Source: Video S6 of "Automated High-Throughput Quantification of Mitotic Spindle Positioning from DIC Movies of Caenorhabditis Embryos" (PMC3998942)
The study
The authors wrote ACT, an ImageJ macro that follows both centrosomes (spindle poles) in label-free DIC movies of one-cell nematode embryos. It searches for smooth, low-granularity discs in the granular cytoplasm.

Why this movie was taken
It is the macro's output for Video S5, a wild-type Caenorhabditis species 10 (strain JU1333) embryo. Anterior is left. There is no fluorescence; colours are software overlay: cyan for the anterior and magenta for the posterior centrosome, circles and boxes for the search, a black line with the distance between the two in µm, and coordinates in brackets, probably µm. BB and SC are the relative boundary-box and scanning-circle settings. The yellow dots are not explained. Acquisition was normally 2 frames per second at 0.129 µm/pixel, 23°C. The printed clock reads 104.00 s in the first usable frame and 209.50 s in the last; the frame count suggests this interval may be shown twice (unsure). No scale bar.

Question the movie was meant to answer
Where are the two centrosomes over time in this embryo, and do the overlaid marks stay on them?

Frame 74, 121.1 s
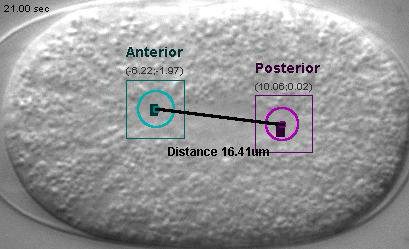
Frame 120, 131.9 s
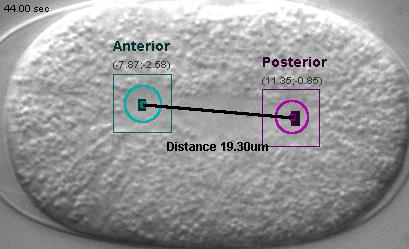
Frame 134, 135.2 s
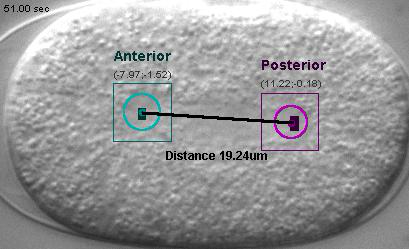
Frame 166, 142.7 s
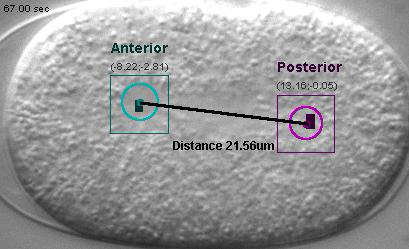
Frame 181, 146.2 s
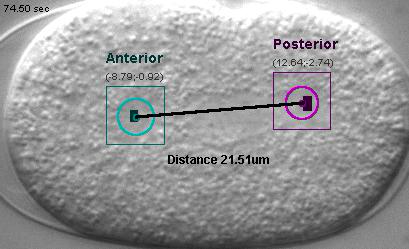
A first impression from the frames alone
The anterior mark repeatedly creeps posteriorly at one constant rate, about 0.097 µm/s, which suggests a built-in slip of the macro. The printed anterior long-axis positions change by almost the same amount per second in many separate intervals: 10–16.5 s (−7.29 to −6.66), 16.5–21 s (to −6.22), 21–23 s (to −6.03), 42–44 s (−8.06 to −7.87), 67–68 s, 80.5–84.5 s (−9.24 to −8.85), 84.5–87 s (to −8.61), 112–113 s, 119.5–120.5 s, 132–138.5 s (−9.42 to −8.79) and 177–177.5 s. Each gives about 0.095–0.10 µm/s, or 0.048 µm (roughly 3/8 pixel) per frame. Forces on a centrosome would hardly give one identical speed and direction from before elongation to cytokinesis. The posterior long-axis values instead fall on whole-pixel multiples of 0.129 µm. A rounding offset when the search box is re-centred, corrected by later jumps, is a probable cause. If so, part of the early 'displacement as a unit' (10–21 s), the pause at 79–84.5 s and the alternating advances of the two poles is artefact. Large-scale displacement and elongation survive.

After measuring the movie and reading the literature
Tracking software caps the anterior centrosome's backward speed
The steady rearward creep of the front spindle-pole mark is the software's own speed limit: in this embryo its lopsided search box lets the mark move at most 3/8 of a pixel per frame toward the rear, so the constant speed is not a property of the cell.

Untested first: the macro's code was not available, no manual track exists for this embryo, and the egg heights entered are unknown. What follows separates what the numbers show from what they suggest.

In the one-cell worm embryo the anterior spindle pole moves forward and back as the spindle shifts and lengthens. Here its mark often creeps rearward at one speed. The observation is right: of 418 steps, 309 are exactly +3/8 pixel, none is larger and none is zero. All eleven intervals listed by the first reader sit at that limit in every frame.

The limit follows from Table S2. The anterior search box runs from half its height ahead of the last position to one pixel behind. With a box 11.25 pixels high, scanning in whole pixels from -5.625 cannot pass +0.375. The same rule predicts the posterior mark's steps, -6 to +1 whole pixels, as seen in 418 of 418. All five outputs opened have a cap, with no anterior step above it in 2,151; the value differs between movies as the box arithmetic allows. A speed set by the cell would not do this. The base box heights were fitted, and rounding the cropped frame height reproduces only three of five.

The first reader proposed a rounding offset with later jumps. Offset and jumps are real, but on five frozen frames a re-implementation catches up and then dithers. It is a speed limit. Run on the raw movie S5, the Table S2 box comes closer to the printed track (0.41 µm) than a symmetric (0.72) or reversed box (0.82), although step-by-step agreement is poor for all three, about 0.3.

What the centrosome does meanwhile is less sure. In S5 the smoothest disc lies rearward of the mark in 137 of 139 frames, by a median 0.47 µm and up to 1.9. In two of the six longest runs (7-24 and 78-91 s) it advanced about 1.4-1.5 µm, and in one about 0.8; in the other three it made little net advance. Aster and spindle form one smooth valley, so part of this lag may be the spindle pulling the search.

The paper gives the box limits but not their consequence, and no figure viewed plots this embryo. A 42-species survey cites this program among its methods; any effect there is untested. Both the mark and the unrestricted re-implementation agree on the net anterior shift, about 2.6 µm. Step speeds, pauses and alternating advances read from the anterior track should not be interpreted.

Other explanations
1) One constant biological speed (about 1%). For: most frames share it. Against: exact lattice, no zero steps, and a different cap in other movies.
2) A rounding slip that goes on drifting on a still object and is reset by jumps (first reader's wording; about 5% as stated). For: the fractional offset and the jumps are real. Against: frozen frames show catch-up then dither.
3) Misreading or display rounding (under 1%). Against: the ring drawn in the image follows the printed value at 203.0 px, 10-90% range 202.5-203.3.
4) The mark is right and my unrestricted minimum is pulled into the smooth spindle (40-50% as a contributor to the lag size). For: aster and spindle form one smooth valley. This leaves the cap intact but means centrosome error is not measured here.

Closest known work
Nearest: PMC3998942 (source, opened). Same: the asymmetric box in Table S2. Different: its consequence, a cap on posterior-directed speed, is not stated; that consequence is what is left as new. PMC5794175 (PLoS Biol 2018, passages read): 42 nematode species tracked with an automated program citing this paper [56] and a second program [57], or by hand; the passages read mention no directional limit. PMC5707392 (Sci Rep 2017, passages read): pixel locking, a sub-pixel bias worsened by narrow windows; also a tracking artefact, but about centroiding, not a one-sided search range. PMC7511230 (not opened): nematode spindle dynamics. 4 searches found no paper reporting the cap.

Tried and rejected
Against or limiting my reading: (a) step-by-step correlation of my re-implementation with ACT is only 0.34, no better than symmetric (0.32) or flipped (0.36) boxes; only rms and cap fraction favour Table S2, and tripled frames inflate dither, so the symmetric box also shows 0.42 of steps at +0.375. (b) Lag is not confined to runs: median 0.70 µm in runs (n = 66) and 0.36 outside (n = 73). (c) In 3 of 6 long runs the smooth region made little net advance (-0.19 to +0.19 µm), so the mark may be chasing a noisy or spindle-biased minimum. (d) Only 1 run exceeds the shuffled 99th percentile. (e) Two S4 two-frame steps are off the lattice. (f) Crop-height rounding matches 3 of 5 movies. Discarded: first digit templates misread 7, 5, 9 (rebuilt in 16); my first in-run lag split kept 2 samples (redone in 38); free posterior tracker ran into the spindle, so no posterior lag is claimed; first ring centring was noisy (redone in 23).

